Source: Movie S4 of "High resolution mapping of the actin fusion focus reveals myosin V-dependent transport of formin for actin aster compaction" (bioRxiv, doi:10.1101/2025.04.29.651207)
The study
The authors map proteins at the site where two mating Schizosaccharomyces pombe cells fuse, and study how the formin Fus1, which assembles actin filaments, relates to the myosin V motor Myo52.

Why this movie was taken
Fus1 normally acts in mating cells. Here its disordered region is replaced by a FUS low-complexity region with 27 added arginines (Fus1ΔIDR-FUS LC-27R), a variant that forms small foci in vegetative (mitotically growing, non-mating) cells. This lets the authors watch the formin outside the fusion site. Cells express this chimera tagged with sfGFP and Myo52 tagged with mScarlet-I; no drug treatment is stated. Three panels show the same field: left green, middle magenta, right merge. The panels are unlabelled; green is presumably the Fus1 chimera and magenta Myo52. Widefield fluorescence, one image about every 600 ms; 19 frames, no printed clock. Playback is sped up 7.2-fold. Scale bar 2 µm.

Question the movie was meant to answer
How do the Fus1 chimera and Myo52 signals behave over time in vegetative cells, and how do their positions relate to each other?

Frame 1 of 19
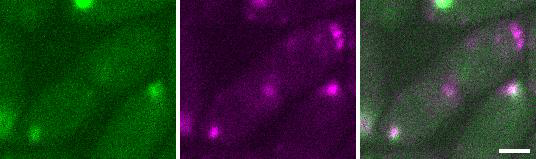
Fission yeast is a rod-shaped cell that grows at its poles and divides by building a septum at its middle. The formin For3 is known to build actin cables from the poles and, during division, from the division site, and the myosin V Myo52 walks along them to deliver secretory vesicles to both places (PMC4833314). Fus1 is normally made only for mating, when it assembles a dense actin focus that concentrates Myo52 and its cargo, wall-digesting enzymes included, at the fusion site. Here the Fus1 chimera, its disordered region swapped for an arginine-rich FUS segment, is expressed outside that context. The movie can therefore ask whether formin clusters gather Myo52 without the rest of the mating machinery.

The central cell appears to be dividing: a dark band interrupts the diffuse chimera signal across its full width, with the outline pinched at both ends, as expected for a septum between two daughters. At the outer pole of one daughter and at the near tip of the neighbouring cell, Myo52 is concentrated at or right beside a chimera focus. This fits motors collecting where the formin makes filaments, though both could simply be enriched at a pole. The sister daughter's outer pole carries several Myo52 dots without a distinct chimera focus, and a hazier Myo52 patch with only a weak chimera signal lies beside the septum; these pools probably rely largely on the cell's own actin. A single frame cannot show whether the pairs move together.

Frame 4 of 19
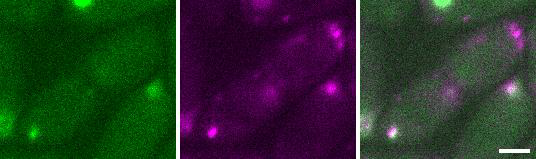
The chimera foci and Myo52 clusters stay paired for the roughly 1.8 s of this interval. At the outer pole of the central cell's first daughter both signals remain compact and shift at most about 0.1 µm, while at the neighbour's tip Myo52 keeps its place about 0.2 µm to the side of the chimera focus. This persistence makes a chance overlap less likely and suits motors held on filaments made by the formin, though such small shifts do not yet show that the pair travels as a unit.

Myo52 away from the foci is more changeable. The dots at the sister daughter's outer pole vary in shape and relative brightness, and the patch beside the septum grows more diffuse. A faint Myo52 streak lies along one side of the sister daughter, with no matching chimera signal; it is probably Myo52 on an endogenous actin cable, blurred by movement or made of several motors. In the first daughter, another faint Myo52 dot without chimera lies along the side, about 2 µm from the pair toward the septum.

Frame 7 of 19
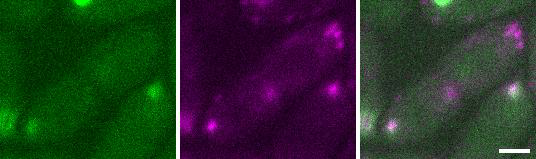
The chimera focus and Myo52 cluster at the first daughter's pole now move as a unit. Over about 1.8 s both shift roughly 0.4 µm in the same direction while staying near the pole, most of it in the first 1.2 s. The neighbour's pair and the Myo52 patch beside the septum do not make this shift, so drift of the field cannot explain it. Joint movement argues for physical coupling, probably Myo52 held on filaments whose ends the formin binds. What moves the pair remains open: motor pulling, slow diffusion, or attached actin cables flowing away from the pole as they grow, a flow that For3 dots are known to ride (PMC2605553). The chimera focus also looks fainter and broader, through loosening or a slight change in depth.

In the neighbour, Myo52 stays slightly offset from its chimera focus. Without a chimera focus, the Myo52 dots at the sister daughter's pole rearrange within their cluster. The streak along her side and the faint Myo52 dot ahead of the pair both persist, so some Myo52 is already lodged along the cell's flanks.

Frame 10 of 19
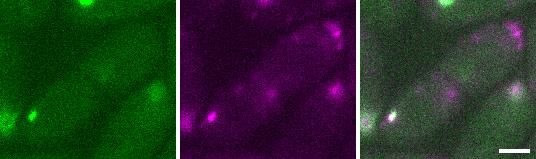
The chimera focus and Myo52 cluster at the first daughter's pole travel together again, and faster. They cover about 0.6 to 0.8 µm in 1.8 s, the last step being the longest, moving from the pole along the daughter's side toward the septum while neighbouring structures stay nearly in place. As they speed up, the chimera becomes compact, bright and elongated. It lies about 0.1 µm ahead of Myo52, too little to order the two proteins, while a faint Myo52 tail reaches back toward the pole. Actin itself is not labelled, so polymerization pushing the focus, cable flow and motors hauling it along a cable all remain possible. The earlier dimming was therefore not lasting loosening; a return to focus probably contributes to the brightening.

The faint chimera-free Myo52 dot that sat ahead on the same side leaves its place; probably the same dot reappears about 1.7 µm nearer the septum within 1.2 s. Such a speed is close to the 1.2 µm/s reported for Myo52 cargo (PMC3386988), so this side of the daughter may already carry a cable that Myo52 can follow away from the pole.

The neighbour's pair stays together but becomes more diffuse, perhaps by shifting in depth. At the sister's pole, Myo52 dots still rearrange along the tip without a chimera focus.

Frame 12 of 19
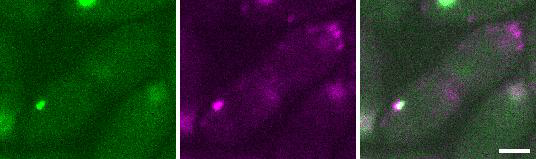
The chimera focus and its Myo52 cluster keep running as one unit, along the first daughter's side toward the septum. They cover about 0.85 µm in 1.2 s, again with the second step longer. This makes slow diffusion an unlikely explanation. At about 2.7 nm per subunit, filament growth alone would need to add over 250 subunits per second. Hauling by Myo52 along an endogenous cable is therefore more plausible, though actin is unseen. The faint chimera-free Myo52 dot now waits ahead on the line the pair is following.

The chimera leads, and Myo52 now sits more clearly toward its pole-side edge; if the channels were taken in sequence, some of this offset could reflect travel between exposures. A faint Myo52 trace stays near the pole as the focus advances, as expected if motors remain on filaments behind it, or if a separate spot has been uncovered.

The neighbour's pair stays at its tip but blurs strongly, both signals spreading by about half or more of their former width, more like a move out of focus than a loss of protein. The sister's side streak has disappeared, as expected for motors leaving a cable or the focal plane, and at her pole Myo52 still rearranges into separate dots without a chimera focus.

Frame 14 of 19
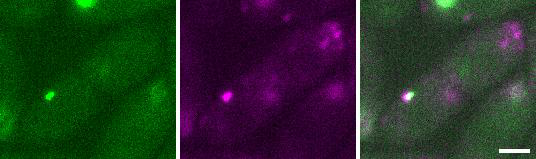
The chimera focus and its Myo52 cluster keep running as one unit along the first daughter's side. Both cover about 0.8 µm in 1.2 s in nearly a straight line, at about 0.7 µm/s and without clear further speeding up. This is below but near the 1.2 µm/s reported for Myo52 cargo (PMC3386988), and directed motion at such a speed favours Myo52 hauling the focus along an endogenous cable. Since Myo52 walks toward barbed ends, a cable carrying it away from the pole would probably be one built from the division site, where For3 and Myo52 are both known to gather (PMC4833314), or one of mixed polarity. Cable flow from the pole would also go this way, but is generally reported as slower.

The chimera still leads by about 0.2 µm. A channel delay of only 0.3 s could produce that gap at this speed, so the order is weak evidence for filament polarity. The Myo52 left near the pole is now a separate faint spot, which argues against a long trailing filament bundle.

The neighbour's pair stays at its tip, still blurred. At the sister's pole, Myo52 gathers into an additional inner dot without a chimera focus, and at the septum a second Myo52 dot stands out beside the hazy patch.

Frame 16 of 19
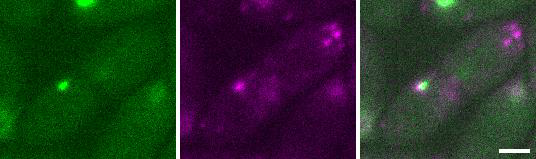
The chimera focus and its Myo52 cluster run on as one unit, along the first daughter's side toward the septum, as expected for cargo on an actin cable. They cover about 1.0 µm in 1.2 s, close to 0.9 µm/s, with the second step slightly longer. The pair now reaches the place where the faint chimera-free Myo52 dot had waited, so both used nearly the same route. This shared path, with no pause or reversal, further supports hauling by Myo52 along an existing cable over diffusion, though the cable itself is unlabelled.

The chimera's lead is about 0.25 µm. Faster travel during a channel delay could account for it, so it need not mean the two are separating. Myo52 dims by about a quarter while the chimera stays bright; some motors may be detaching, or the two may differ in depth. The chimera-free Myo52 at the sister's pole is split into about four dots and the inner one sharpens, making general bleaching an unlikely cause. The neighbour's pair stays at its tip, still blurred.

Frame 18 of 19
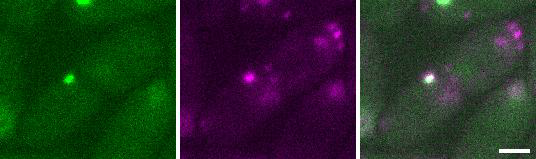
The chimera focus and its Myo52 cluster brake sharply at the septum end of the first daughter's side, within about 1 µm of the dark band. In the first 0.6 s the chimera advances about 0.4 µm and Myo52 about 0.7 µm; in the next 0.6 s both move less than 0.2 µm. The pair has thus run nearly the whole length of its daughter, from the outer pole to the division site. The motors have probably reached the end of a cable anchored at the septum, where Myo52 normally delivers cargo (PMC4833314), although opposing motors or a snag could also stop them, and this could be a brief pause.

As the pair slows, the chimera's lead vanishes and the two overlap almost completely. This strengthens the case that the lead came mostly from a channel delay, although Myo52 truly catching up with a stalled formin would look similar. Myo52 also becomes bright again, so the dip was brief and not a lasting loss of motors.

A faint chimera-free Myo52 dot brightens at the septum's edge, about 1.4 µm beyond the pair; where it came from is not visible. At the sister's pole an inner chimera-free Myo52 dot shifts about 0.5 µm inward and becomes more diffuse. The neighbour's pair stays at its tip.

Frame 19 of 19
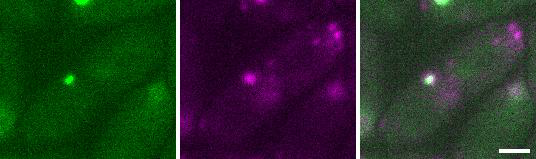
The chimera focus and its Myo52 cluster have all but stopped beside the septum, still together: each moves less than about 0.1 µm in 0.6 s, after covering up to 0.7 µm per frame during the run. The two remain nearly superimposed at rest, which further supports a channel delay as the main source of the earlier lead. Stopping together shows that the pairing does not depend on movement, as expected if the motors stay bound to filaments associated with the formin. Myo52 becomes dimmer at its centre and somewhat broader while the chimera is unchanged, so the motors may be spreading around a still formin cluster, though Myo52 has flickered before. The motors have probably reached the septum end of their cable or are pulling against one another, but the movie ends too soon to tell a pause from a lasting arrest.

At the sister's pole, the inner chimera-free Myo52 dot lies about 0.2 µm farther inward at similar brightness, so it is probably moving slowly away from the pole. The neighbour's pair stays at its tip. Across the movie, the chimera focus consistently travels with Myo52, whereas Myo52 also clusters without it.

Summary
Formins build actin filaments and myosin V motors walk along them. Here the Fus1 chimera, expressed outside mating, forms foci that gather Myo52. The central cell appears to be dividing, with a septum between two daughters. At 0 s a chimera–Myo52 pair sits at the outer pole of one daughter, and chimera-free Myo52 dots at the outer pole of the other. The pair barely shifts until about 1.8 s, then moves slightly by 3.6 s. It accelerates along its daughter's side from about 3.6 to 6.6 s and runs toward the septum at roughly 0.7–0.9 µm/s until about 9.6 s. By 10.2–10.8 s it has nearly stopped within about 1 µm of the septum, still paired, about 4 µm from its start. A faint chimera-free Myo52 dot takes nearly the same route ahead of it. The speed, directness and shared path fit hauling by Myo52, probably along a cable of the cell's own actin, although filament growth or cable flow could contribute and actin is unlabelled. The neighbour's pair stays at its tip throughout but blurs from about 5 s, probably by leaving focus. At the sister's pole, Myo52 continually rearranges without a distinct chimera focus.

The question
The chimera focus and Myo52 stay together in vegetative cells, whether at rest, moving or stopped. Frames 1–4 show the pair at the pole, frames 5–18 its joint travel, and frame 19 near-complete overlap at rest. The movie answers clearly that the two signals co-move in this cell. The chimera's lead of up to 0.25 µm grows with speed as a constant delay of about 0.26 s would predict, and vanishes at the stop, so it is probably mostly a channel delay. The relation is one-sided: the tracked foci carry Myo52, but Myo52 also clusters and moves without the chimera. The movie only partly addresses mechanism: it shows neither actin nor which partner recruits or moves the other, and only one focus runs. A companion movie with labelled actin shows a chimera dot moving along an actin cable.

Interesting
1. The pair leaves a pole and runs to the septum. Myo52 is known to deliver cargo to the division site along For3-dependent cables (PMC4833314), so it may follow a cable whose barbed ends lie at the septum; cable flow from the pole, or mixed polarity, would be alternatives. The direction is certain, the track a guess. Imaging LifeAct and a septum marker together, with and without For3, would test it.

2. The pair stops close to the septum, near the hazy Myo52 patch, after nearly crossing its daughter. It has probably reached the end of its track, but opposing motors or a snag are possible. Confidence is moderate for the place and low for the cause, since only about 1 s of arrest is seen and the septum is inferred from the dark band. Longer, faster volume imaging with labelled actin, membrane and septum would help.

3. Foci differ in mobility and content. One runs while the neighbour's stays put, and a very bright chimera focus in the cell at the field's edge also stays, with relatively little Myo52. Motor number or anchoring may decide which foci run. Confidence is moderate for the difference, low for the cause. Measuring Myo52-to-chimera ratios against speed in many cells, and deleting Myo52 or adding latrunculin, would test it.

